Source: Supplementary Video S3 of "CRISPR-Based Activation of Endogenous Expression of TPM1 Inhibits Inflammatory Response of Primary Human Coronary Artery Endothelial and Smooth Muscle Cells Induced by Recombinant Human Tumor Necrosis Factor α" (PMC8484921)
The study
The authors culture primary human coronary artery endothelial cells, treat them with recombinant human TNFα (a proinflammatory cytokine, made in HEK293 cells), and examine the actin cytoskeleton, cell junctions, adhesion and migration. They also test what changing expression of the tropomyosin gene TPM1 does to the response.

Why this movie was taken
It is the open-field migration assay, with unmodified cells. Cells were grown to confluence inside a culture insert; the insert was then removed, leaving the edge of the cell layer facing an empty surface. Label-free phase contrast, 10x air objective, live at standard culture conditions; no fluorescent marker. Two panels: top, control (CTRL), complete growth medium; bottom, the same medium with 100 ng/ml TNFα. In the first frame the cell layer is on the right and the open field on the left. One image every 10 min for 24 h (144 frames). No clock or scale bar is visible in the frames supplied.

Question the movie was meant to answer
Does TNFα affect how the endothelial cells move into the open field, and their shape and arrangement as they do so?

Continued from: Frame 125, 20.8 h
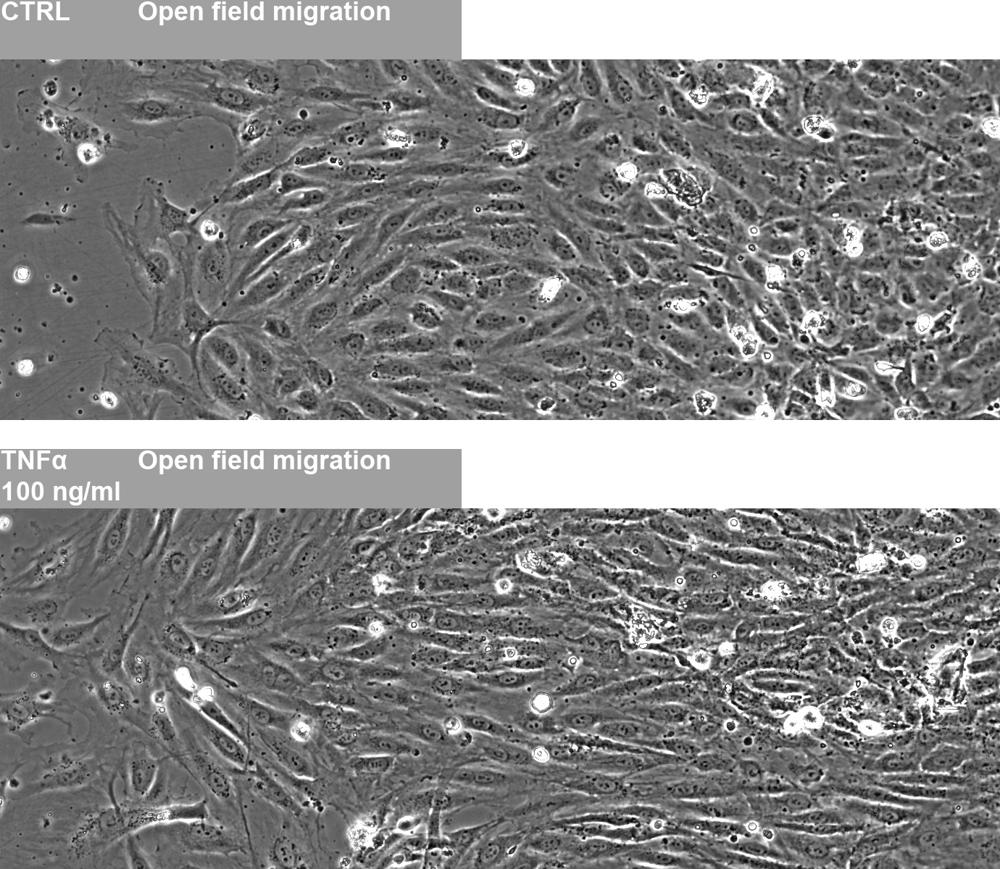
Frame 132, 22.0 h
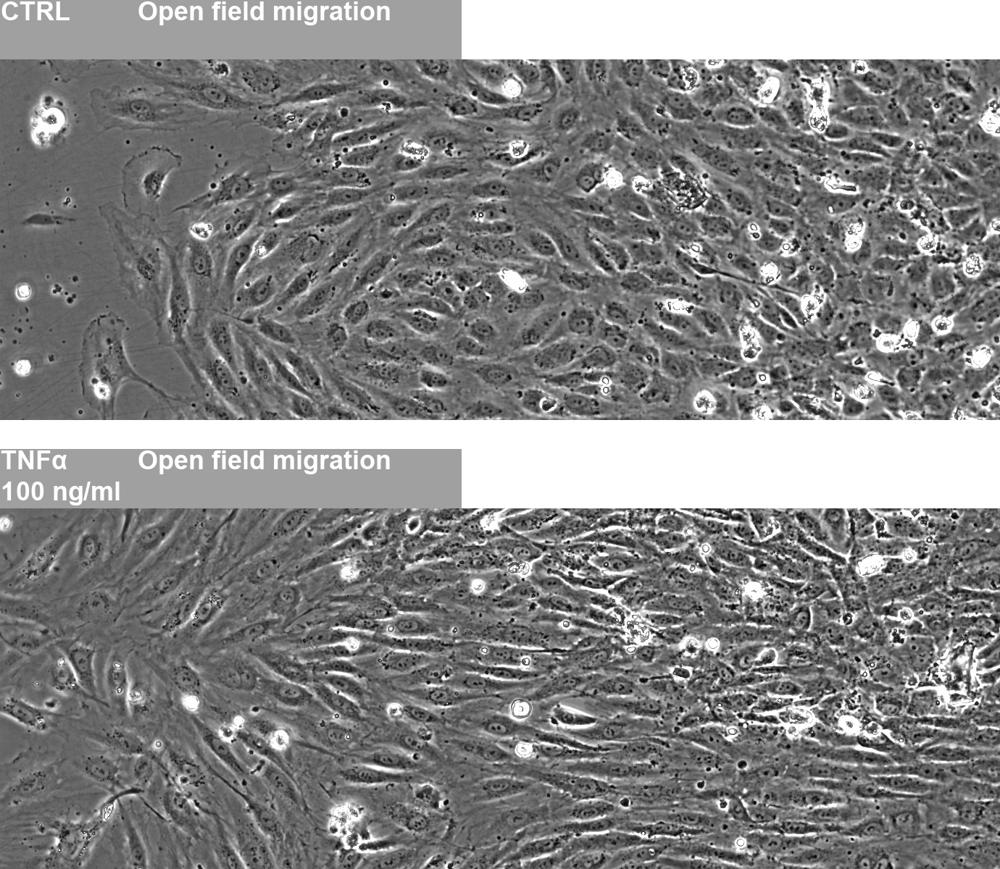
Control edge cells turn outward push into individual movement, so the sheet gains little. The presumed daughter beside the branched cell keeps a process to the sheet until about 21.1 h, has lost it by 21.5 h, then slips past its neighbours along the margin and by 22.0 h stands clear with a fan-shaped lamella. A star-shaped follower at the sheet edge draws in its side arms and stretches into a spindle alongside the branched cell, so cells now lie along the edge instead of pointing outward. The cell that pinched at 19.6 h advances into the field trailing a long tail, while the outermost cell contracts into a bright mass by 22.0 h, drawing in an attached round body: death, detachment or mitosis.

Under TNFα, followers spread between the converging streams, closing much of the space behind the leaders. The two-lobed refractile mass shrinks to a single small bright body, still without re-spreading, and a strand lying across the array retracts by 21.8 h, suggesting adhesion release. Behind, most TNFα cells stay slender and parallel, though a few lie crosswise; control followers are broader and curve in arcs, making shape and alignment the clearest difference.

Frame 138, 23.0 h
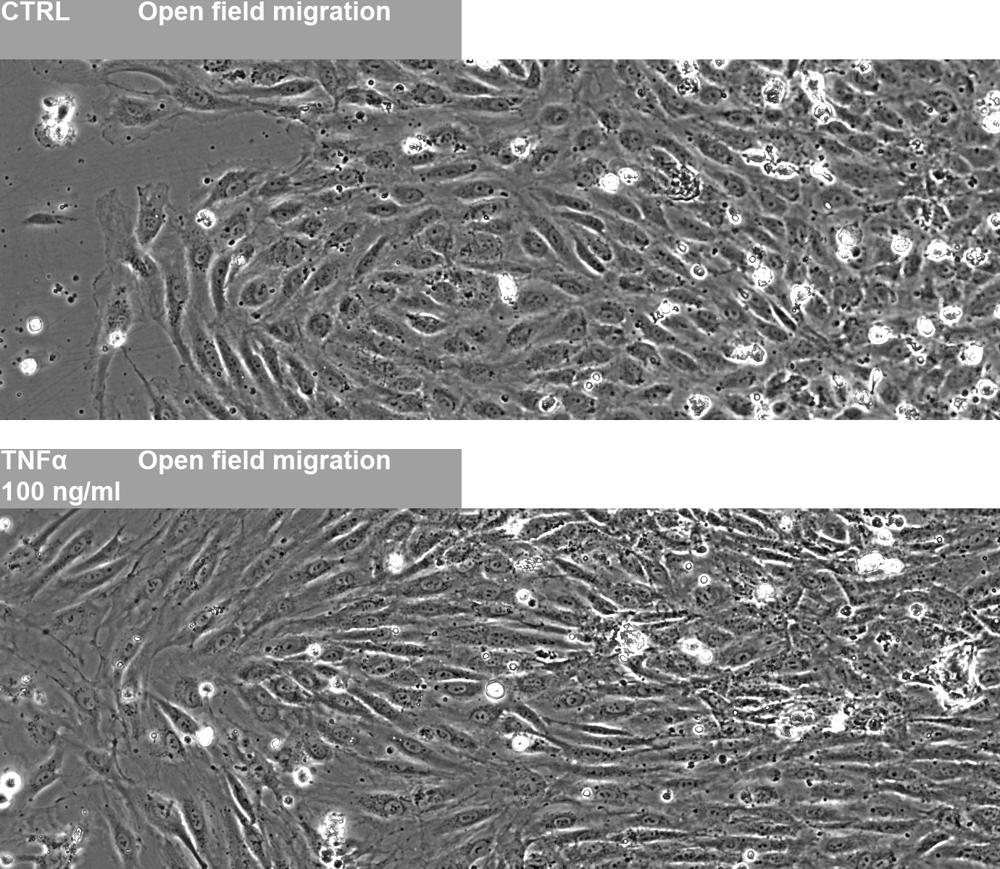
Division now appears clearly in the TNFα layer, twice. A bright spindle cell within the parallel array gives two adjoining round bodies at 22.3 h, which elongate by 22.5 h and soon blend into the array. A second cell, at the limit of view among the leaders, rounds up by 22.7 h, is a sphere with a mottled dark centre at 22.8 h, and is two adjoining round bodies at 23.0 h. TNFα therefore does not prevent every cell from dividing, whether in the array or at the front. The first pair also suggests that new cells can quickly take up the local orientation, probably guided by their neighbours. Slender followers still curve toward a focus behind the leaders, with most of the array intact.

Control edge cells regroup without moving outward. The presumed daughter loses its fan-shaped lamella, narrows to a taut spindle by 22.5 h, then re-spreads against the branched cell, as expected if contraction outpaces protrusion before new adhesions form. The long-tailed cell moves along the margin to meet them, forming a loose chain. The bay beside them remains open, even deepening slightly. The outermost bright mass becomes granular and irregular but has not re-spread, so its fate stays open.

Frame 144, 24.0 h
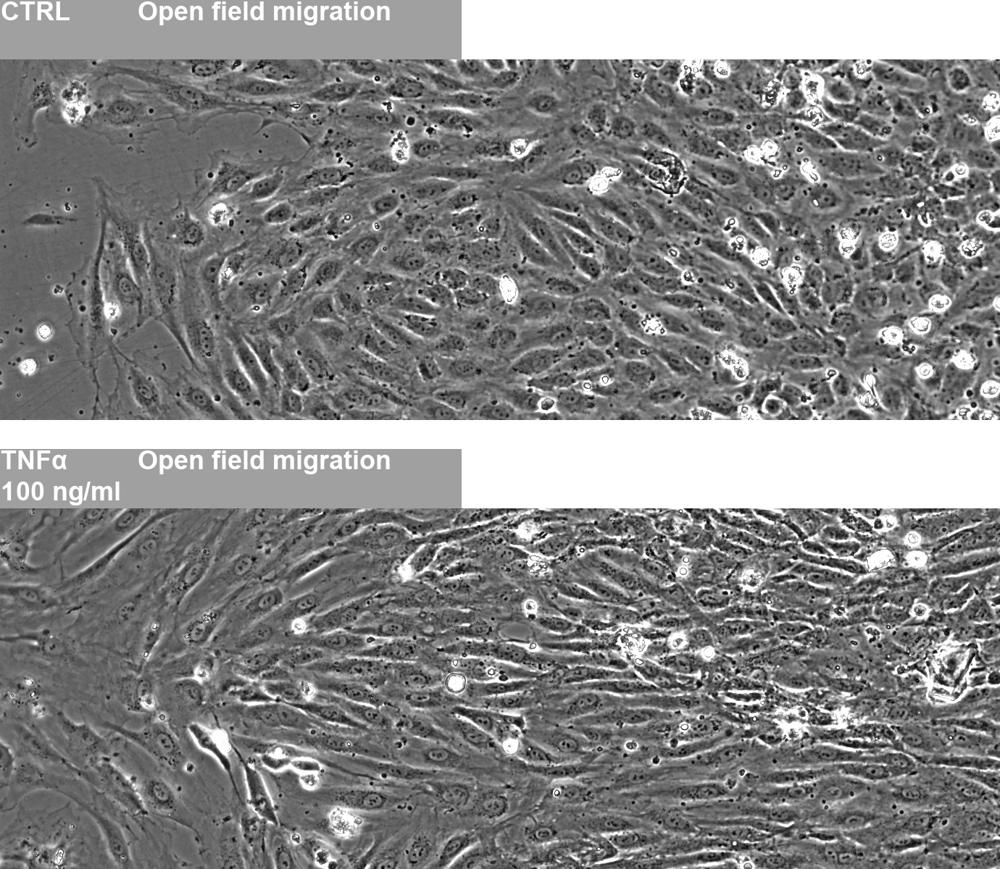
Control edge cells end the day still protruding and contracting without closing the bay. The outermost cell, a bright mass since 22.0 h, proves alive: from about 23.3 h thin lamella spreads outward from it, and by 24.0 h a flattened, granular cell lies beside remaining round bodies. The presumed daughter loses its broad lamella and the edge group narrows into taut spindles, as contraction again overtakes protrusion, while a follower extends processes toward them.

Under TNFα, the two round bodies seen among the leaders at 23.0 h elongate by 23.2 h and lie flat by 23.3 h, as daughters re-forming adhesions would. Traction still converges on the focus behind them. Beside it, a slender cell brightens at 23.7 h and shortens by 24.0 h, and open space persists: adhesion release or early mitosis could explain this. One rider moves forward as the deep clump stays fixed.

Over 24 h, TNFα cells became slender and parallel and advanced farther here, while control cells stayed broader and more varied in direction. The contrast is greatest deep in the layer, where the TNFα cells share a direction about twice as strongly as controls. Stress fibres are a plausible cause, but neither actin nor junctions are visible, and one field cannot establish speed.

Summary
Removing the insert gave a crowded endothelial layer a free edge. At 0.0 h both layers were compact with nearly straight fronts. By 1.5 h edge cells had flattened and spread lamellae, and crowding then eased progressively backward as followers stretched and moved. This fits actin-driven protrusion, new adhesion and pulling through cell contacts, though no molecule was visible.

Up to about 12.8 h both fronts gained similar distances. TNFα cells formed a broad, slender, near-parallel array from about 4.5 h. From 13.8 h a TNFα leader and its stream moved ahead, a lead spanning several cells by 16.4 h, while the outer control edge hardly gained between 15.1 and 17.6 h. The foremost TNFα cell reached the field limit by 18.1 h, and spaces behind the leaders partly closed afterwards.

Control edge cells repeatedly detached, regained contact and swapped the lead, leaving an open bay at 24.0 h. Two probable divisions began at the control edge near 19.6 h, one perhaps incomplete; two clearer ones followed under TNFα, at 22.3 and 23.0 h. Other cells in both layers rounded up without daughters, some probably dying.

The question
Partly. The clearest difference is in shape and arrangement, and it is one of degree and depth. In the rows behind the front TNFα cells align sooner (4.5 h), but from about 10 to 14 h control cells there are aligned just as well. Deep in the layer TNFα cells stay slender and share a direction about twice as strongly as controls from 13.8 h to 24.0 h. In other endothelium TNFα induces stress fibres and elongation (PMC12454053), which could explain this.

Movement is less certain. Fronts are comparable to 12.8 h; between then and 19.8 h the TNFα front gains roughly twice as much or more, until the field cuts it off. The study's wound movie agrees in direction: its gap halves by about 4 h with TNFα and about 7 h in control. But edges are uneven and each movie shows one field per condition. The movie cannot establish faster migration in general or show that stress fibres or altered junctions cause the alignment.

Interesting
1. Control edge cells detached and regained contact (12.8–13.8 h, 15.1–17.6 h), while at 13.6 h another lost its link. Their contacts may break under traction and re-form. The cycle is fairly clear; junction state is unknown, since thin bridges could be missed. Live VE-cadherin imaging with traction microscopy would test it.

2. Slender cells converge on foci: behind the TNFα leaders (18.6–24.0 h) and in a control fan at 24.0 h. Near the TNFα focus a slender cell beaded and collapsed at 19.3–19.5 h, and its refractile remnant never re-spread. Orientation defects are known in endothelial layers (PMC12518141) and might concentrate tension and favour detachment or death. Convergence is clear; its mechanical role is a guess. Mapping orientation, stress and cell death across many fields, with and without mild myosin inhibition, would test it.

3. The division within the TNFα array at 22.3 h gave two cells that soon blended into it. Neighbours may guide daughters and so preserve alignment. Division is clear, guidance tentative, from a single event in the array. Tracking labelled nuclei and comparing daughter orientation in aligned and disordered regions would test it.

